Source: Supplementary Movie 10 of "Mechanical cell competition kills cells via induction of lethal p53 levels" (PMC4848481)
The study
The authors co-culture MDCK (dog kidney epithelial) cells with and without silencing of the polarity gene scribble, film them, and ask how neighbouring cell populations affect each other's growth and survival.

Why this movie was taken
It is a co-culture assay of unlabelled wild-type (WT) cells with GFP-labelled cells called scribRES. The scribRES population was derived from MDCK cells carrying a tetracycline-inducible scribble shRNA by keeping them in tetracycline for 20 days, then expanding them without it. Such assays are normally plated at about 1 labelled to 10 wild-type cells, with tetracycline added to silence scribble; the caption does not restate this for this movie. Single panel: transmitted-light image (grey) showing all cells, with GFP (green, a nuclear marker in this study's labelled lines) marking only scribRES cells. 10x air objective; the printed clock runs from 0 to 78 h over 40 frames, about 2 h apart. No scale bar is visible in the frames checked.

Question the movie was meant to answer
What happens over time to the GFP-labelled cells, in number, position and arrangement, when they grow together with wild-type cells?

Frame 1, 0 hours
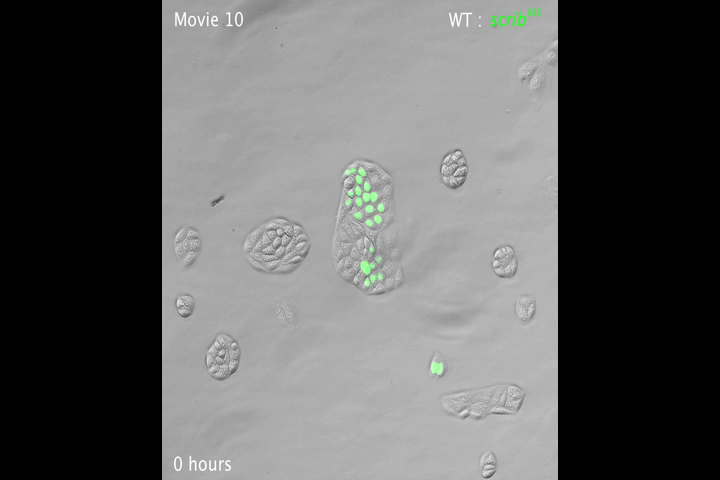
The system is a young epithelium made of two MDCK populations that share one culture surface. MDCK cells divide as cohesive islands, held together by E-cadherin junctions, and their islands spread and merge into a sheet whose crowding then slows division and promotes extrusion. Scribble helps set apical-basal polarity. In earlier work, MDCK cells silenced for scribble survived on their own but died when surrounded by wild-type cells, a form of cell competition linked to compaction and p53. The scribRES cells descend from cells kept under tetracycline for 20 days, so the test is whether that history changed how they fare against wild-type neighbours. Nuclear GFP tracks their number and position, but does not report scribble level or p53.

At 0 h the culture is far from confluent, and most islands are unlabelled wild-type cells with open surface around them. The main contest will be in the large central island, where roughly two dozen GFP nuclei form two patches, a fuller upper one and a smaller lower one, probably from a few founders that divided in place. Wild-type cells border both patches. A separate, two-lobed GFP signal, probably two touching nuclei of recent sister cells, sits alone and so lacks wild-type contact for now. Space is still plentiful, so crowding across the culture has yet to begin.

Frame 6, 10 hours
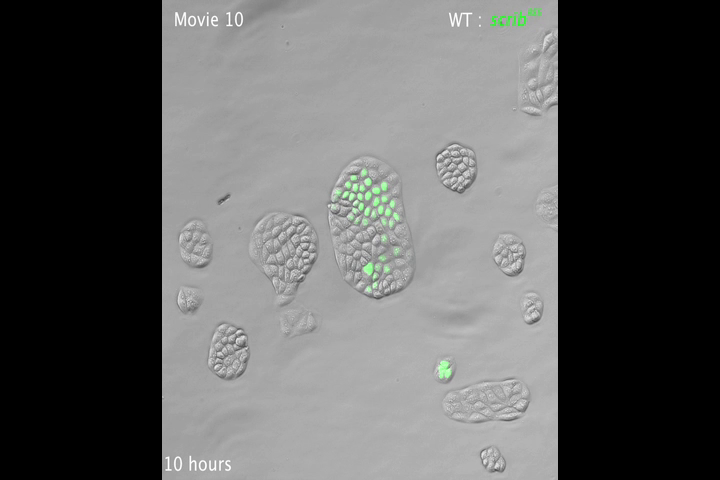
Both populations are proliferating, but the two scribRES patches have diverged. The upper patch roughly doubled, from about 16 nuclei to the low thirties, with most of the rise between 4 and 8 h. Such clustered divisions fit related cells that are partly in step. Their daughters stay together as a cohesive group. The lower patch holds at about eight nuclei, mostly dimmer, while the wild-type cells around it multiply. It has not visibly lost cells, so this looks like a slower or later cycle rather than elimination; its persistently large nucleus may be polyploid.

The central island widened only modestly, so cell number is outpacing area and local density is rising, even with free edges. Wild-type islands elsewhere also fill with smaller cells, so growth is not confined to scribRES cells.

The isolated scribRES pair becomes four nuclei between 2 and 4 h, in cells that are rounded at 4 h, and stays a compact cluster of about four to 10 h. Its first round thus falls near the upper patch's burst and needs no wild-type contact.

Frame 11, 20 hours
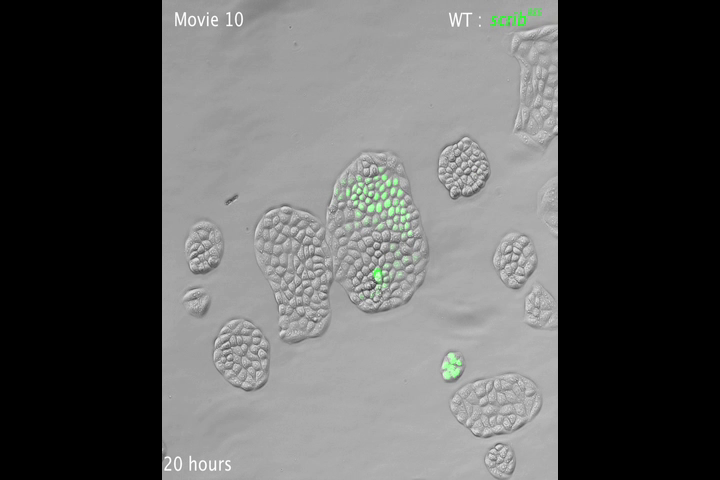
Both populations keep dividing as free space runs down, and the scribRES cells are holding their own. The upper patch changes little until about 16 h, then fills with smaller, closer nuclei by 20 h, rising from the low thirties to roughly fifty. Coming about 12 h after the earlier burst, this fits a second, partly synchronous round of division. Daughters stay together, and the patch extends down one flank of the island toward the lower group.

The lower patch also gains dim nuclei, mainly around 12-14 h, so its cells were delayed rather than arrested; they probably inherit weak GFP expression. Its giant nucleus turns compact and very bright at 20 h, beside rounded, refractile cells. That could be mitotic rounding or the start of death and extrusion.

A neighbouring wild-type island absorbs a small colony, then meets the central island by 18-20 h, removing free edge there. The isolated scribRES cluster adds a few nuclei but barely spreads, still without wild-type contact.

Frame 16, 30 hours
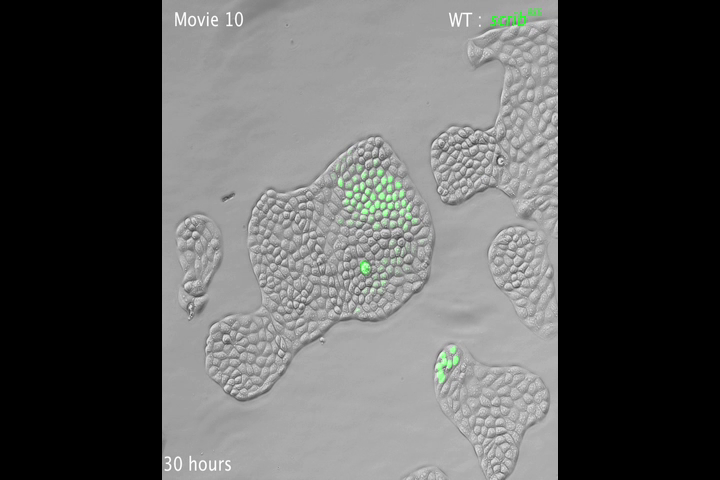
Separate colonies are now fusing into one epithelium, so scribRES cells gain more wild-type contact. The left-hand wild-type island seals to the central one by about 24 h and the notches between them fill, probably through new E-cadherin junctions and edge cells crawling or pulling on actin. A further island joins by 28 h. Wild-type cells also reach the isolated scribRES cluster at about 24 h. By 30 h its eight to ten nuclei line the outer rim of the joint colony, stretched out but not visibly reduced.

The upper scribRES patch completes its second round by about 24 h, reaching roughly sixty nuclei, then holds that number to 30 h with no clear third burst. Crowding may be slowing its cycle, though the next round could simply be late. Neither it nor the dim lower group shows clear loss.

The compact bright cell persists for 10 h without dividing, which argues against mitotic rounding. It may be an abnormal, arrested cell or a dying one retained on the sheet.

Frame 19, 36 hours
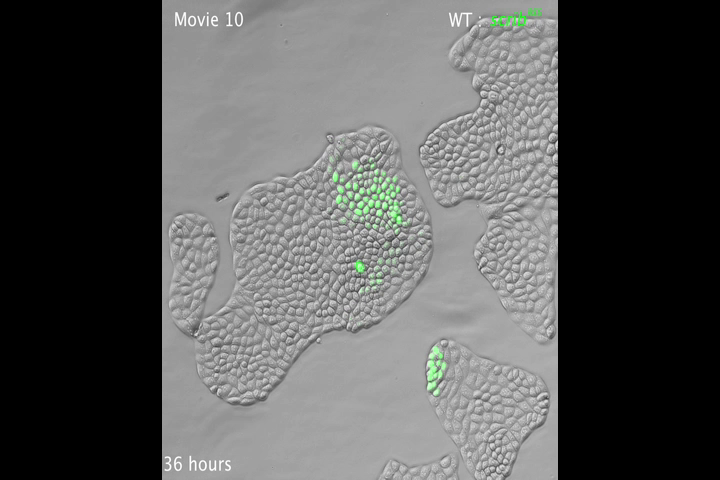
The scribRES cells are still dividing in contact with wild-type cells, and they now pack more tightly instead of taking much new ground. In the upper patch, nuclei become smaller and closer, most clearly at 34-36 h along its lower right flank, and their number rises from about sixty to roughly eighty while its outline changes little. A third round of division is therefore under way, beginning abruptly between 32 and 34 h, later than the 12 h spacing of the first two and apparently less synchronous. Crowding could have lengthened the cycle.

The cluster at the rim of the lower colony also grows, to roughly fifteen nuclei, in a narrow band between wild-type cells and the free edge. Wild-type cells may be confining it, or strong cohesion among sisters may keep it compact.

Wild-type colonies keep joining, on the left by about 32 h and on the right by 34 h. Wild-type cells around the dim group are also smaller, so crowding is shared. That group and the compact bright cell persist, with no clear elimination.

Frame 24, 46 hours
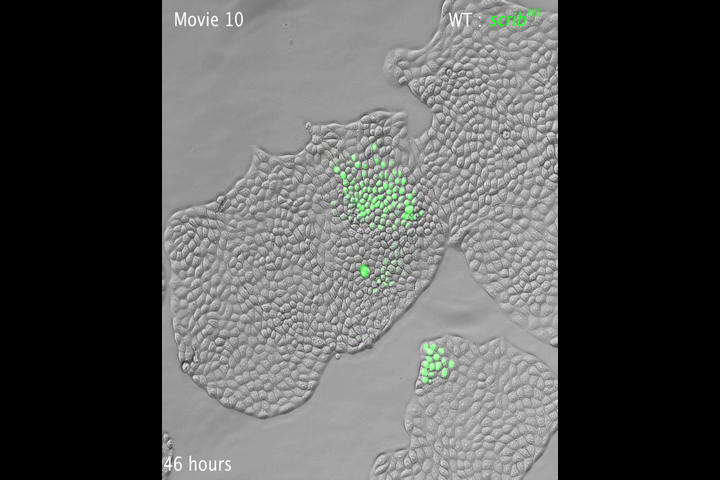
The scribRES cells keep multiplying as the spaces around them close, so mixing with wild-type cells still brings no net loss. The left wild-type colony seals to the central island by about 42 h, and the right one meets it at 44-46 h, removing free edge beside the upper patch. There, nuclei shrink and rise to just over a hundred. They lie densest toward the island's interior and looser toward the remaining upper free edge, where cells can still spread, so local space probably sets packing.

A few cells probably do die. One unusually bright cell at the patch's left margin is gone by 46 h, and at the right margin GFP breaks into small fragments beside a bright clump that has lasted since about 36-38 h, too long for mitosis. Similar small fragments appear at the lower tip of the rim cluster from 44 h. Breaking nuclei suggest apoptosis, though nothing here labels it.

The rim cluster gains only a few nuclei but changes from a narrow band to a rounder group as wild-type cells beside it advance outward. Sister cohesion, wild-type pressure or both could do this. The dim group persists, closely packed. The compact bright cell, now undivided for about 26 h, looks more like a long-lived abnormal cell than one actively dying.

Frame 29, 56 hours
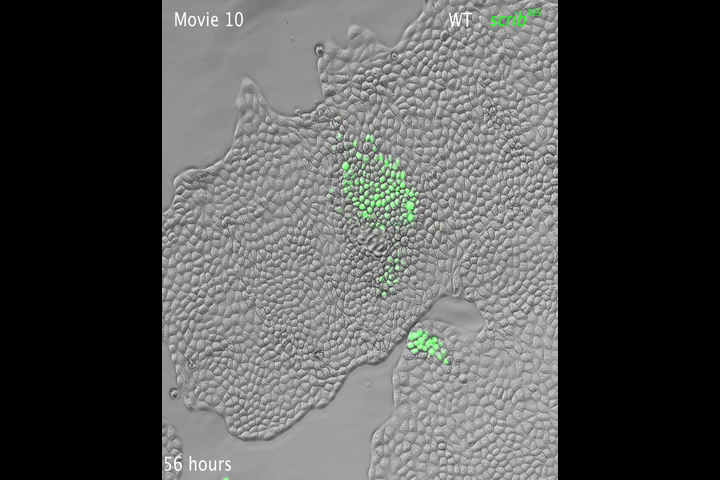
The colonies are fusing into one sheet, and scribRES cells are being enclosed and packed rather than cleared. Wild-type colonies seal above the upper patch at about 50 h, removing its last nearby free edge. The patch stays cohesive and dense and reaches roughly 135 nuclei, with a few cells trailing from its upper left margin. The rim cluster condenses between 48 and 52 h and is displaced a few cell widths toward the central island, ahead of wild-type cells that cover more of its outer border. It tightens to perhaps 25 nuclei, and by 56 h the central island meets that corner. Wild-type pressure and sister cohesion both remain plausible. Small GFP fragments and refractile debris line its border with wild-type cells at 50-54 h, so some cells probably die there while the group as a whole persists.

From about 52 h, a patch of mostly unlabelled cells between the upper and dim groups rises out of focus and enlarges. This is probably a dome: in MDCK sheets, apical-to-basal transport pressurises fluid beneath the layer (PMC10690596). Compression buckling is an alternative.

The compact bright cell vanishes between 48 and 50 h, probably through extrusion or lysis, while the dim group persists.

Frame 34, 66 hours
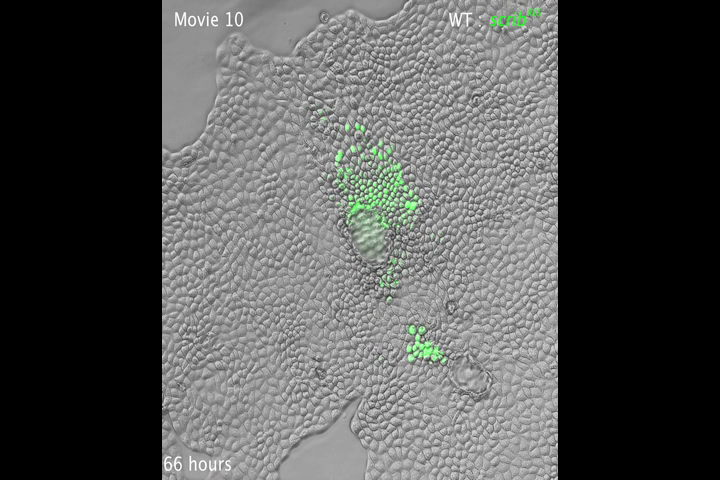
The scribRES cells are now enclosed in a nearly continuous sheet, still packed rather than cleared. Wild-type colonies close the gap beside the rim cluster by about 60 h, so it loses its free edge. Its nuclei stay compact, but a large, rounded, bright cell stands beside it from 60 h and a second by 66 h. Their rounding suggests cells being extruded, although passive displacement as the colonies seal is possible. The upper patch fills with smaller nuclei, especially from 60 to 64 h, to roughly 155, so division continues under crowding.

One to three further GFP nuclei enter at the lower edge of the view at 56-60 h. The wild-type front reaches them and they are out of view by 62 h; they may have been pushed away, but their fate is unknown.

The dome flattens at 58-62 h, then swells abruptly between 64 and 66 h. This collapse and refilling favours trapped fluid over simple buckling: junctions leak or open, reseal, and ion transport rebuilds pressure. GFP haze now lies across it, yet its ground was almost unlabelled at 64 h, so light scattered from the bright patch alongside is as likely as scribRES cells in the roof. A second dome among wild-type cells, from about 62 h, lacks haze. The dim group, squeezed below the first dome, persists.

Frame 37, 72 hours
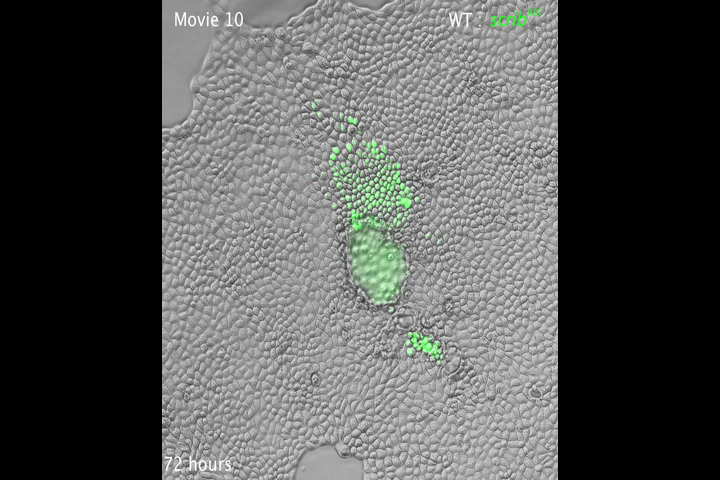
The sheet is now actively pumping and venting fluid, and the main dome becomes its dominant feature. That dome grows slowly to 70 h, then expands sharply toward the rim cluster by 72 h, taking in most of the ground held by the dim scribRES group. Those cells were probably lifted into its roof rather than lost, since a few GFP nuclei remain at its lower margin, but blur prevents a count.

The second dome collapses by 68 h, refills by 70 h and is low again at 72 h. Such rapid cycling fits trapped fluid escaping through transient leaks. At 70 h it too carries a GFP haze, although no labelled nuclei occupied its ground at 68 h, so haze alone does not show scribRES cells in a roof.

The upper patch stays dense and gains few nuclei, without a clear new burst. The two rounded cells beside the rim cluster are gone by 70 h, and the cluster's lit area shrinks by about a fifth between 64 and 70 h. This fits extrusion of a few cells plus tighter packing, since a compact core of roughly two dozen nuclei remains. Small blisters rise alongside. Wild-type cells keep closing the remaining gaps.

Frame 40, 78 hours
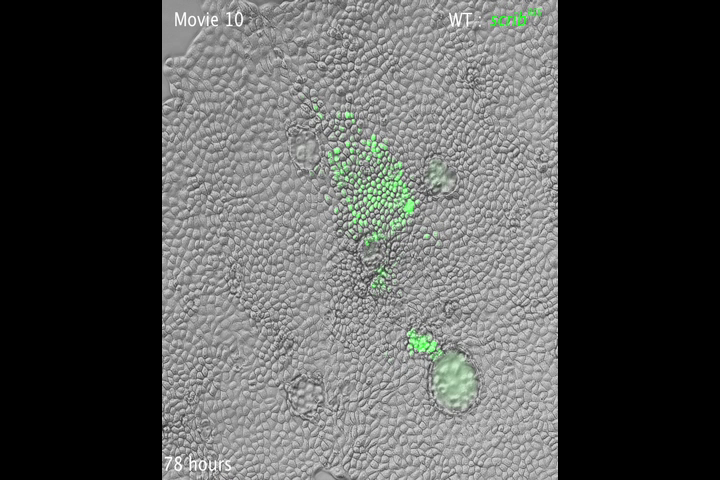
The sheet vents its main dome by 74 h and begins lifting elsewhere, while the scribRES cells remain in place. The collapse returns the dim group to focus, perhaps fifteen to twenty nuclei among small crowded cells, confirming that most were hidden rather than eliminated. The ground between it and the upper patch is still mostly unlabelled. A small blister re-forms above the group by 76 h.

New domes rise beside the upper patch and in distant wild-type epithelium. The largest swells beside the rim cluster between 76 and 78 h, consistent with ion pumping beneath a sealed sheet. Its even GFP haze appears although the cluster stays beside it, whereas the distant dome shows almost none, so the haze probably comes from light of nearby labelled cells.

Wild-type cells nearly close the remaining gaps. The upper patch now holds roughly 180 nuclei, including a chain trailing from its upper left corner, and the rim cluster stays compact. Three dim nuclei sit among wild-type cells to one side, surviving as near-isolated cells. Over 78 h, scribRES cells have multiplied and become enclosed, mostly as cohesive, crowded groups, without the clearance described for scribble-silenced cells; why they persist is not shown here.

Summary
MDCK cells divide as cohesive islands, which spread, fuse and crowd into a sealed sheet. At 0 h, scribRES cells formed two patches among unlabelled cells in one island and a separate pair. Over 24 h, the upper patch grew from about 16 to 60 nuclei in two bursts, around 4-8 h and 16-22 h. Wild-type contact reached the separate cluster near 24 h. From 34 h the upper patch rose again, to roughly 80 nuclei by 36 h, just over 100 by 46 h, 155 by 66 h and 180 by 78 h, so growth slowed as wild-type colonies fused around it and nuclei packed closer. The separate cluster grew to about 25 and rounded up, then stopped growing clearly after about 56 h, while the dim lower group persisted. A few cells were probably lost: one compact bright cell disappeared at 48-50 h, GFP fragments appeared at group margins from 44 h, and rounded cells beside the separate cluster vanished by 70 h. From about 52 h, parts of the sheet lifted, collapsed and lifted again, probably as domes filled by ion transport and emptied through leaks. At 78 h, all three scribRES groups remained in a nearly continuous sheet.

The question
GFP-labelled cells increase roughly eightfold, largely keep their relative positions and remain mostly in cohesive groups, becoming enclosed and tightly packed instead of being cleared. The 0, 20, 46 and 66 h frames show this; 78 h confirms persistence, including the dim group once hidden by a dome. In the study's scribble-silenced co-culture (Movie 1), GFP-lit area instead falls by about 70% between 28 and 52 h as wild-type cells enclose the clones, so the contrast is large, although that is a separate recording. The movie answers the question clearly for overall number, position and arrangement, but only partly for survival: counts are estimates, domes hide nuclei, and scattered deaths are not scored. It has no side-by-side scribble-silenced control, scribble readout or stated tetracycline condition, and only three groups are followed throughout; a fourth, seen at the edge at 56-60 h, leaves view. It therefore cannot show that resistance, or restored scribble, explains persistence.

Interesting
1. ScribRES nuclei crowd together without net loss of any group (36-78 h), while a few cells fragment or round up at borders with wild-type cells. The cells may tolerate compaction, perhaps through weaker p53 activation, or may not be compressed as losers are. I am confident of the crowding, not the mechanism. Measure p53, scribble and death at matched densities, then activate p53 with nutlin.

2. Domes repeatedly form beside scribRES groups, but also in distant wild-type epithelium (52-78 h). Fluid trapping is likely; preference for group borders is only a guess. Map domes across many fields and pure cultures, inhibit the Na/K-ATPase with ouabain, and image tight junctions in confocal sections, which would also show whether GFP haze over a dome comes from its roof cells.

3. Small, crowded unlabelled cells surround the dim group. Some could be scribRES cells with weakened GFP, or wild-type cells compacted alongside them. The crowding is clear, but their identity is uncertain. This matters because GFP counts might underestimate scribRES cells. Use a second heritable label or detect the shRNA cassette, and track lineages at shorter intervals.

